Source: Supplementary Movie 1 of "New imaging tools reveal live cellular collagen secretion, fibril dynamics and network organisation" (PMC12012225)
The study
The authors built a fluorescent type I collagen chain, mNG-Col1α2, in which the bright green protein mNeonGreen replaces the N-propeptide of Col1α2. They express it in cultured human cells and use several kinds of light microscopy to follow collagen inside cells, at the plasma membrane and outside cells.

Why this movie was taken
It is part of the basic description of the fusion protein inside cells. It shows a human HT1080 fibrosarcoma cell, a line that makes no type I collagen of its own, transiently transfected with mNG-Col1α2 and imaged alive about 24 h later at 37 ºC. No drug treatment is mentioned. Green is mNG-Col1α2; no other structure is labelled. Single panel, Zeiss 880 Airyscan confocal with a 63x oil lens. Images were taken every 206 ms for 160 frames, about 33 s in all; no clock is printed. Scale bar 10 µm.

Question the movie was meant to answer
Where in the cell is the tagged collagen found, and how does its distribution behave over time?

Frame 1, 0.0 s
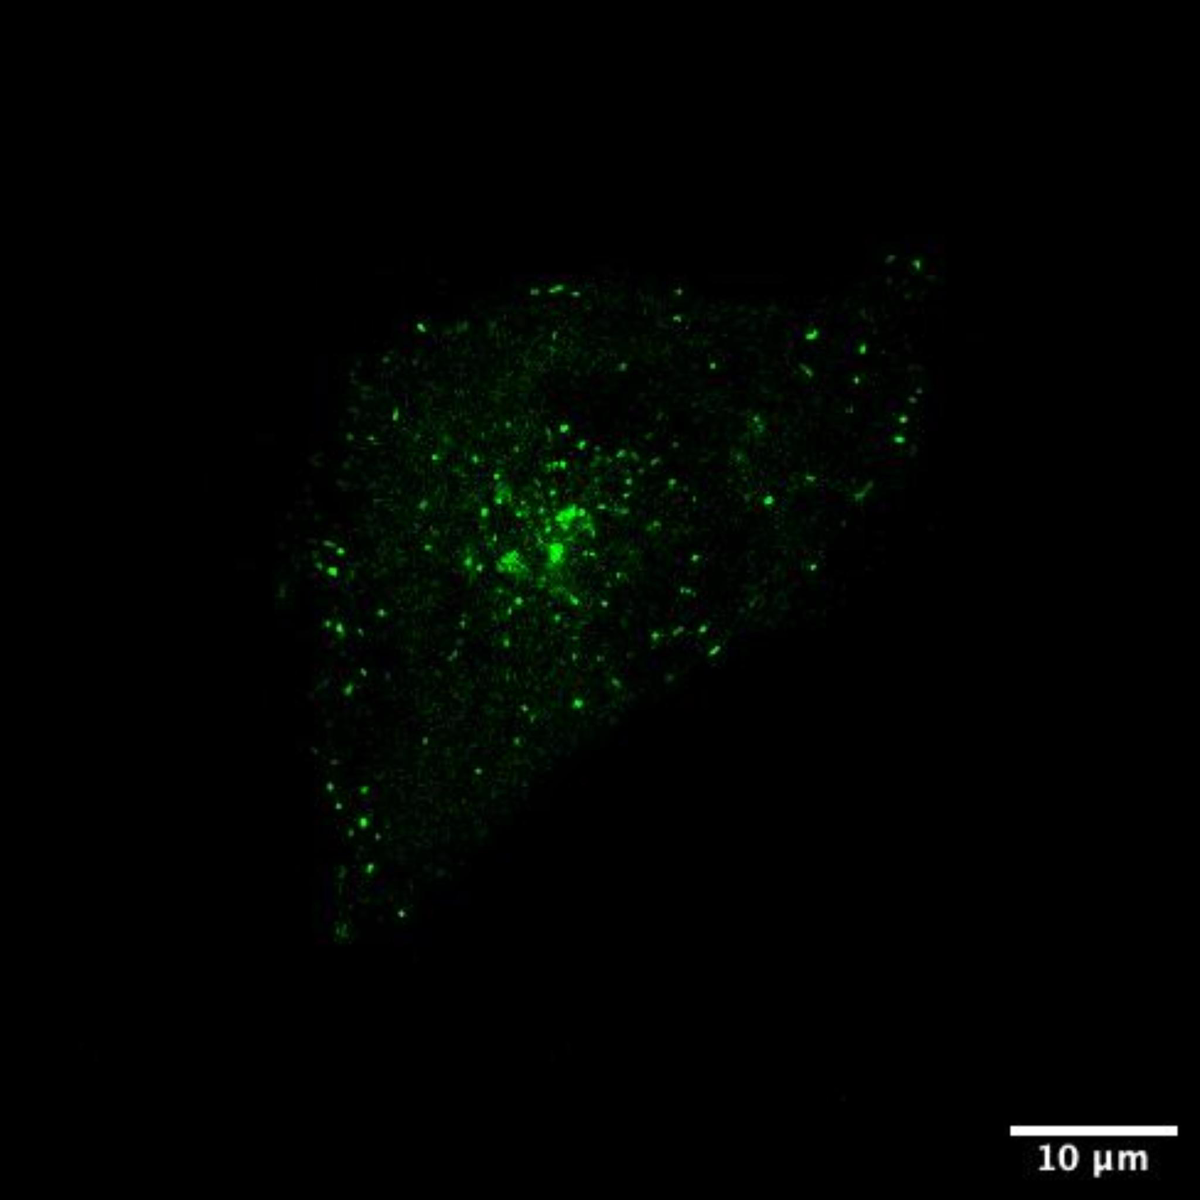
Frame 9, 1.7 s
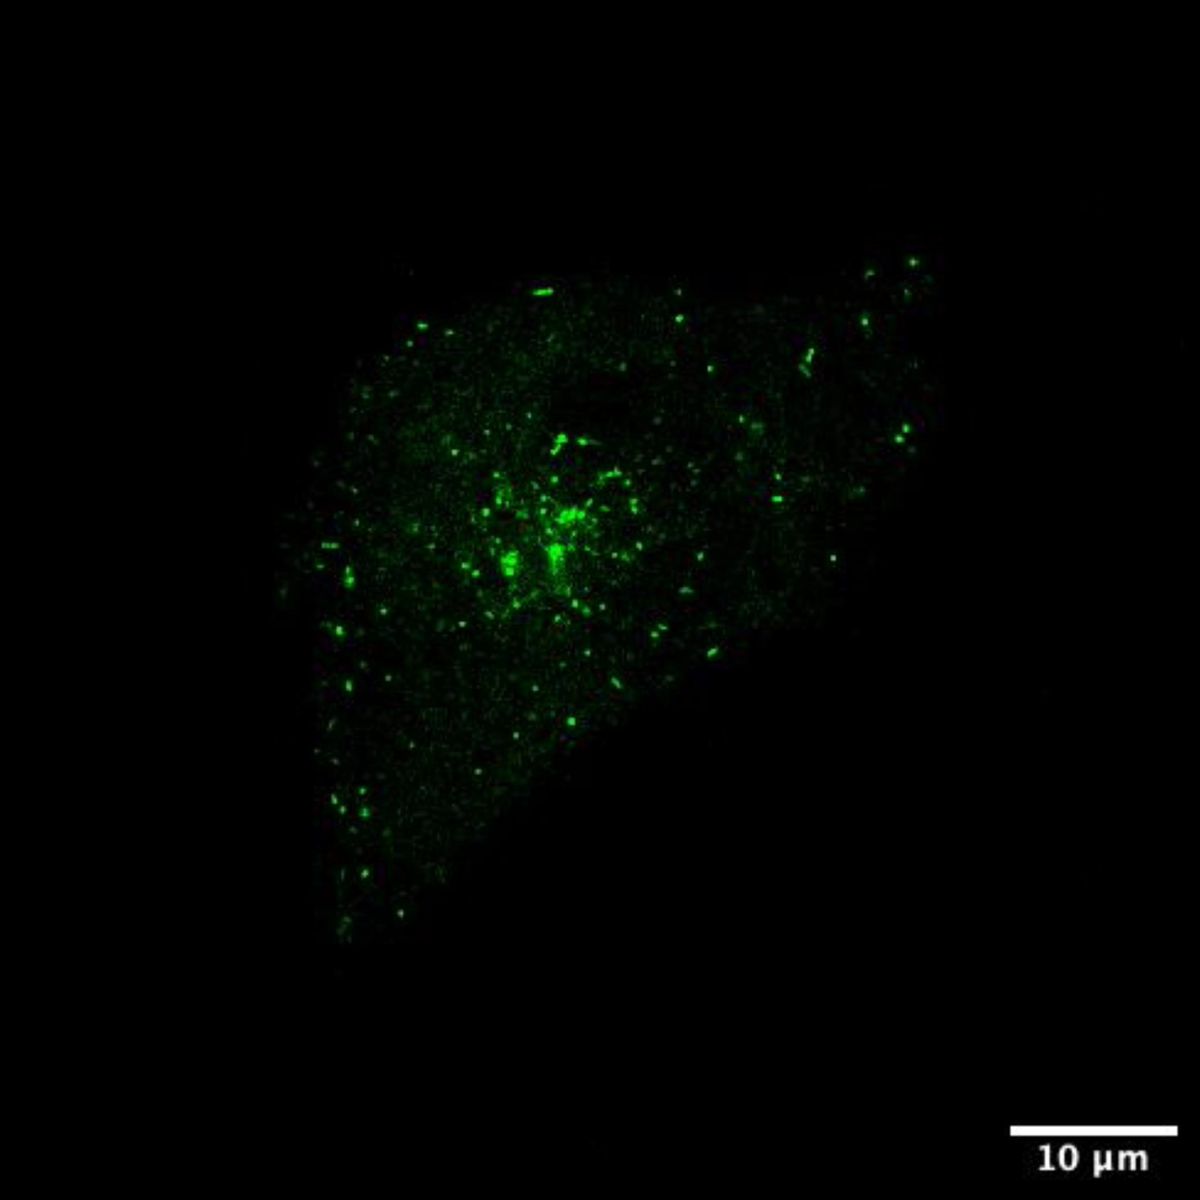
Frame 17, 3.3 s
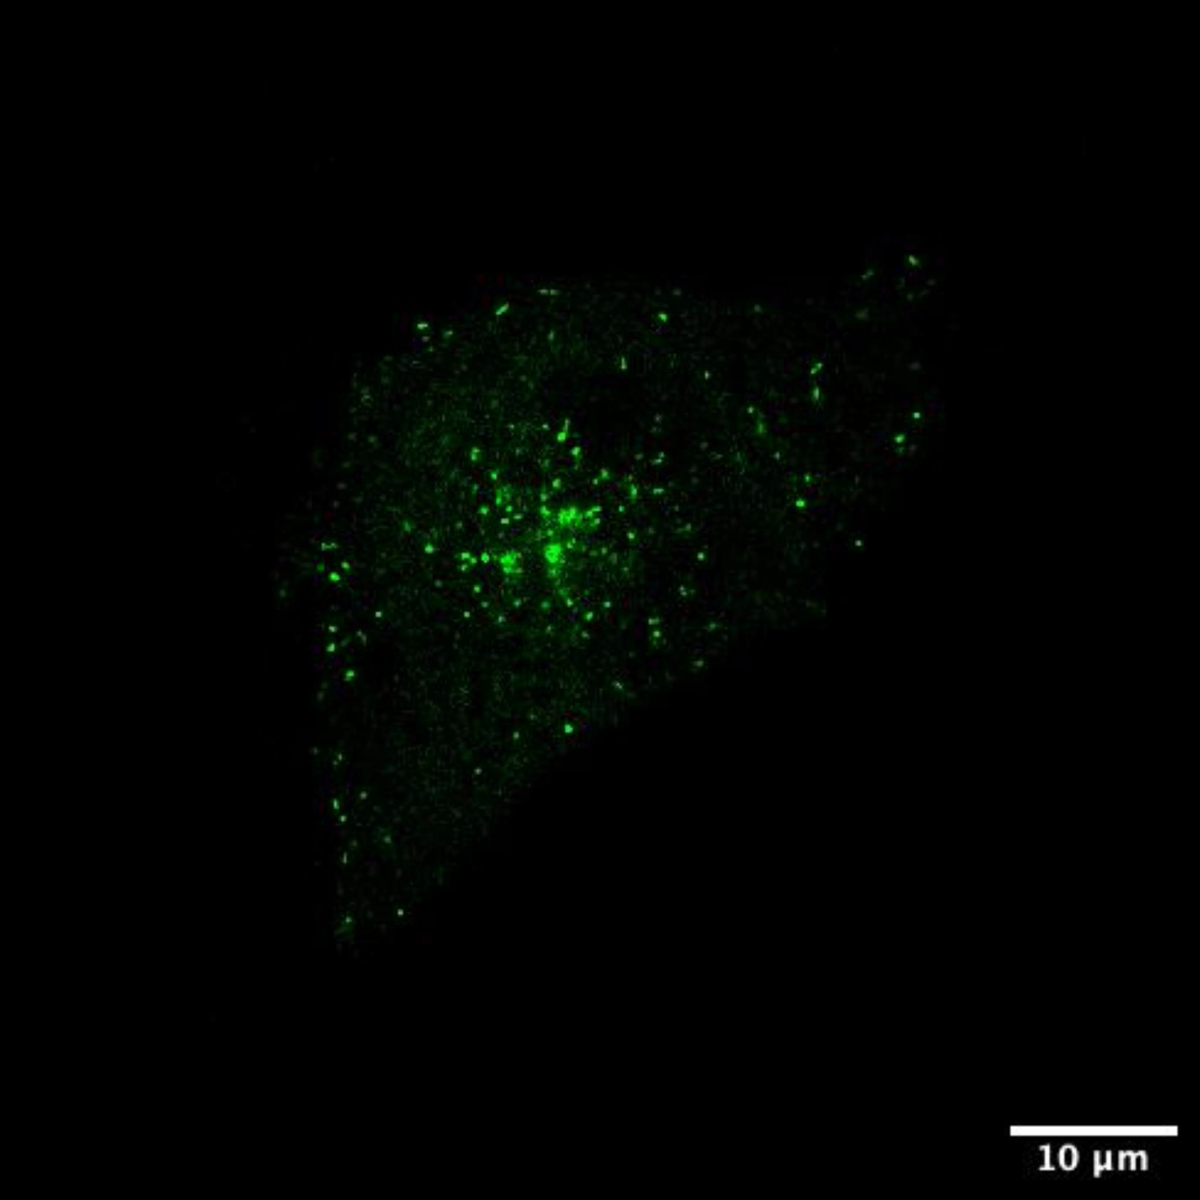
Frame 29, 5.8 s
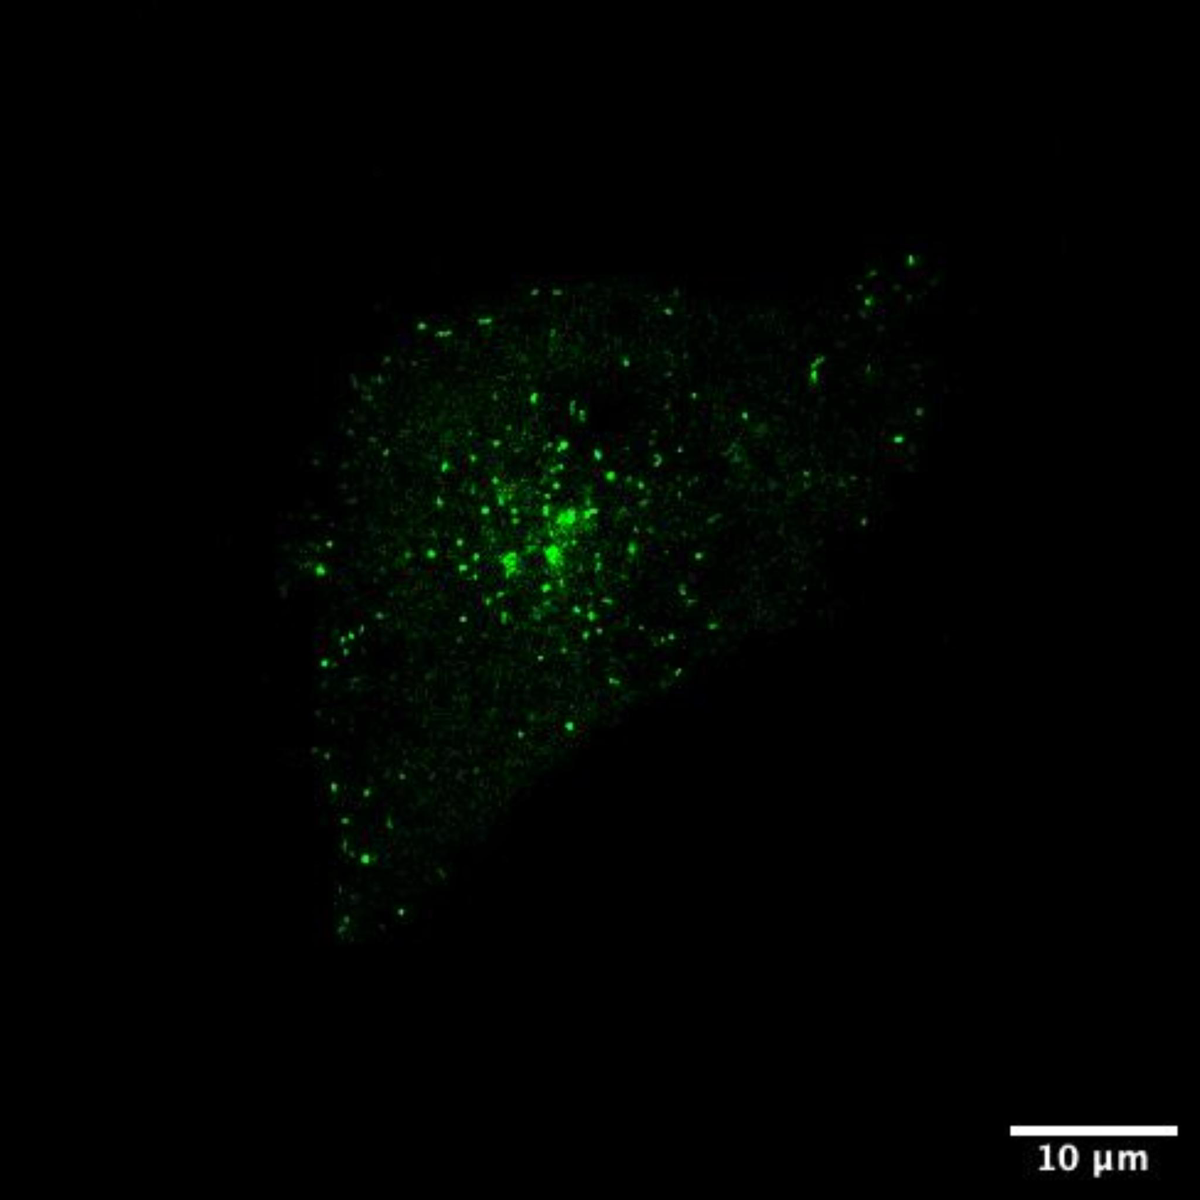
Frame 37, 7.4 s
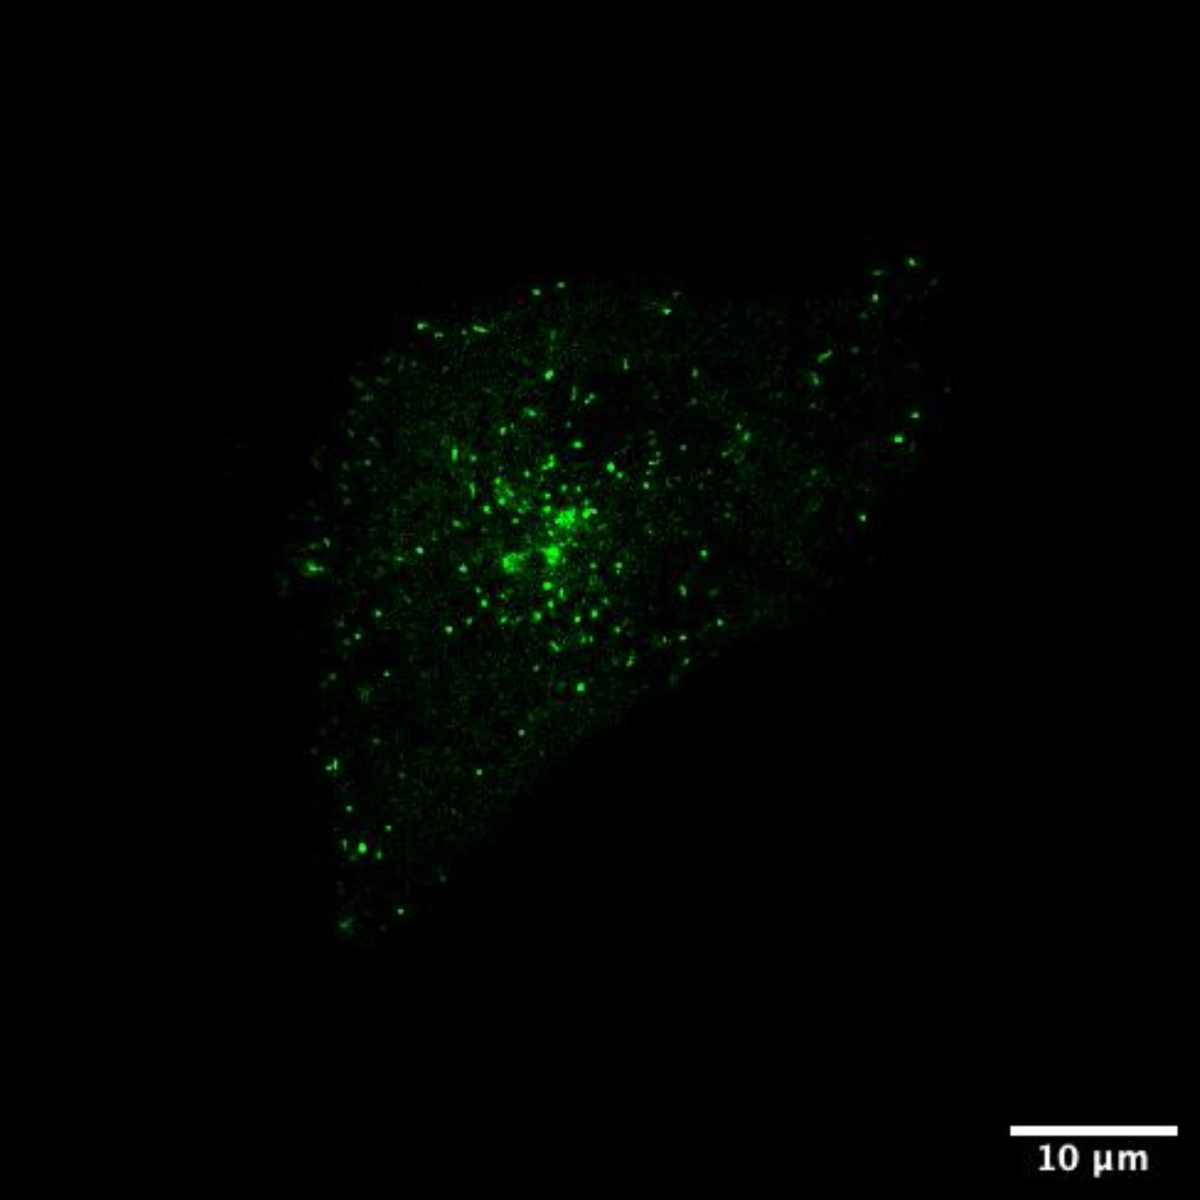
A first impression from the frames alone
The tagged α2 chain sits mostly in mobile post-ER-like puncta, with little ER-like signal, although its host makes no type I collagen. Frames: bright signal is in central bodies and many motile puncta and short rods; the diffuse pool is faint throughout. Knowledge: an unpartnered pro-α2(I) chain is not expected to form a stable normal trimer and would often be retained in the ER or degraded. Inference: the cell may export unpartnered chains, assemble them unusually, send them to lysosomes, or carry mNeonGreen fragments cut from the chain. The outward-biased traffic makes simple ER retention unlikely. What molecule the moving puncta contain is the main unanswered question.

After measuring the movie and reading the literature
Lone tagged collagen chain seen in moving carriers
In one cell of a line said to make no type I collagen, a glowing collagen α2 chain is brightest in moving spots and central bodies, but most of the displayed light lies outside them, and two other cells of this line show a faint ER-like network; what form of the chain travels was not tested.

Type I procollagen is normally two α1 chains and one α2 chain. The first reader noticed that tagged α2, in a cell said to make no type I collagen, appears in moving puncta rather than the ER, and asked what the puncta carry. First, what cannot be tested here: there is no compartment marker in this movie, no blot, and no check of α1 in these cells.

The puncta are real in this one cell: bright central bodies, about 142 spots per frame, and a modest outward lean (43 of 76 long runs outward, 24 inward), with no splice, saturation or strong bleaching. 'Mostly in puncta' is overstated. Spots and bodies hold 26-38% of displayed light. The dim rest covers the cell and its mottled texture partly persists between movie halves (r = 0.65, falling to 0.40 from first to last 25 frames). It may be ER, blur or dim vesicles.

In Movie 3, 2 of 2 transfected HT1080 cells have a thin branching, looping green network beside bright rods. Untransfected neighbours have microtubules but no green, so it is not bleed-through. Against a pure ER reading, green is about three times higher on microtubules than off, and spots hold 45-48% of it. The paper says untreated signal is shared between ER, a likely ERGIC and vesicles, yet its PDI correlation is only 0.26, rising to 0.96 with BFA.

The simplest account is ordinary secretory traffic with a dim, probably partly ER pool, a Golgi/ERGIC-like centre and concentrated carriers. Bursts in HT1080 appear in Fig. 3; I could not reproduce one from Movie 6. They argue against lysosomes as the main destination, without excluding them for some puncta. Complete ER retention does not fit the carriers and bursts.

What travels is untested. The paper treats the missing Col1 as a convenience and gives mass-spectrometry evidence for helical-domain peptides and hydroxylation, but no assembly test, medium blot or HT1080 fibrils. Export is less surprising than it looks: the α2 C-propeptide alone is secreted from HEK293 cells and trimerises reversibly with calcium, without disulfide links (PMC6181919). Extending that to the whole chain is inference. In contrast, tagged collagen IV in this line stayed in the ER until ascorbate was added (PMC10511052), whereas none is listed for HT1080 here.

Verdict: localisation is real, partly overstated, and already reported; export of a lone intact full-length α2 chain is possible but untested. A non-reducing blot of cells and medium, with and without α1, would decide it.

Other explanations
1. Lysosomal or autophagic disposal accounts for some puncta. For: untested (no LAMP1); misfolded procollagen is cleared by autophagy (PMC6331724, abstract only); 24 of 76 runs go inward. Against as the main fate: bursts, outward bias. About 20% for a substantial share, under 10% as the main fate.
2. mNeonGreen cut from the chain is what travels. For: imaging sees only the tag and there is no blot. Against: the N-proteinase site was removed, and IP/MS finds hydroxylated helical-domain peptides, though that does not say what is in carriers. About 15-20%.
3. HT1080 supplies a partner chain. For: lack of Col1 is cited, not tested in this stock. Against: the short IP table lists only PDI and P4HA, and may be selective. About 15%.
4. Low focal plane and display scaling make the ER look faint. For: no clear nuclear void in the main cell. Against: BFA-untreated PDI overlap is also low. About 60% as a contributor; untested.
5. The dim pool is out-of-focus light or sub-threshold vesicles, with little true ER. For: no marker, Pearson 0.26, green enriched on microtubules in Movie 3. Against: looping network in 2 of 2 cells, the paper's own ER statement. About 20%.

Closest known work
PMC12012225 (source, opened): same cell, localisation and host premise; does not address chain assembly.
PMC6181919 (nearest; passages opened): α2(I) C-propeptide alone in HEK293 is robustly secreted; no disulfide-linked homotrimer, but a monomer-trimer equilibrium with Ca2+. Same: α2 domain leaves the cell without α1. Different: isolated domain, no helix, no live imaging. It also states that full-length α2(I) does not form disulfide-linked homotrimers.
PMC5353611 (passages opened): α2(I) C-propeptide alone does not homotrimerise; small amounts of monomer reach the medium when co-expressed with α1. C-propeptide only.
PMC10511052 (passages opened): GFP-α1(IV) in HT-1080, with its partner present, accumulates in the ER until ascorbate is added, then moves in 300-500 nm vesicles. Different: collagen IV, partnered.
PMC8103548 (passages opened): GFP-proα1(I) in RPE1, puncta and post-Golgi carriers after controlled ER release. Different chain.
PMC8860094 and PMC6331724 (abstract only): tagged proα1(I) processing; ER-phagy of procollagen.
Left as new: only the unaddressed question of how a full-length α2 chain is exported without α1, not an answer to it.

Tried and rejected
Saos-2 comparison (Movie 7, 1 cell): by one rule spots hold 36-65% there against 29-42% here. Taken at face value the partnered cell has more, not less, in spots, but scaling, plane, pixel size and expression time (48 h against 24 h) differ, so no partner effect is claimed. Movie 6: display-saturated with blank frames at both ends, so I could not see the burst; exocytosis rests on Fig. 3 alone. Movie 4: rings and grey tubulin prevent fractions. Tubulin bleed-through as source of the Movie 3 network: rejected by 2 untransfected regions, but green is about 3 times higher on microtubules in transfected cells, so a microtubule-linked vesicle contribution is not rejected. Searches for secretion of full-length α2 alone: nothing direct.

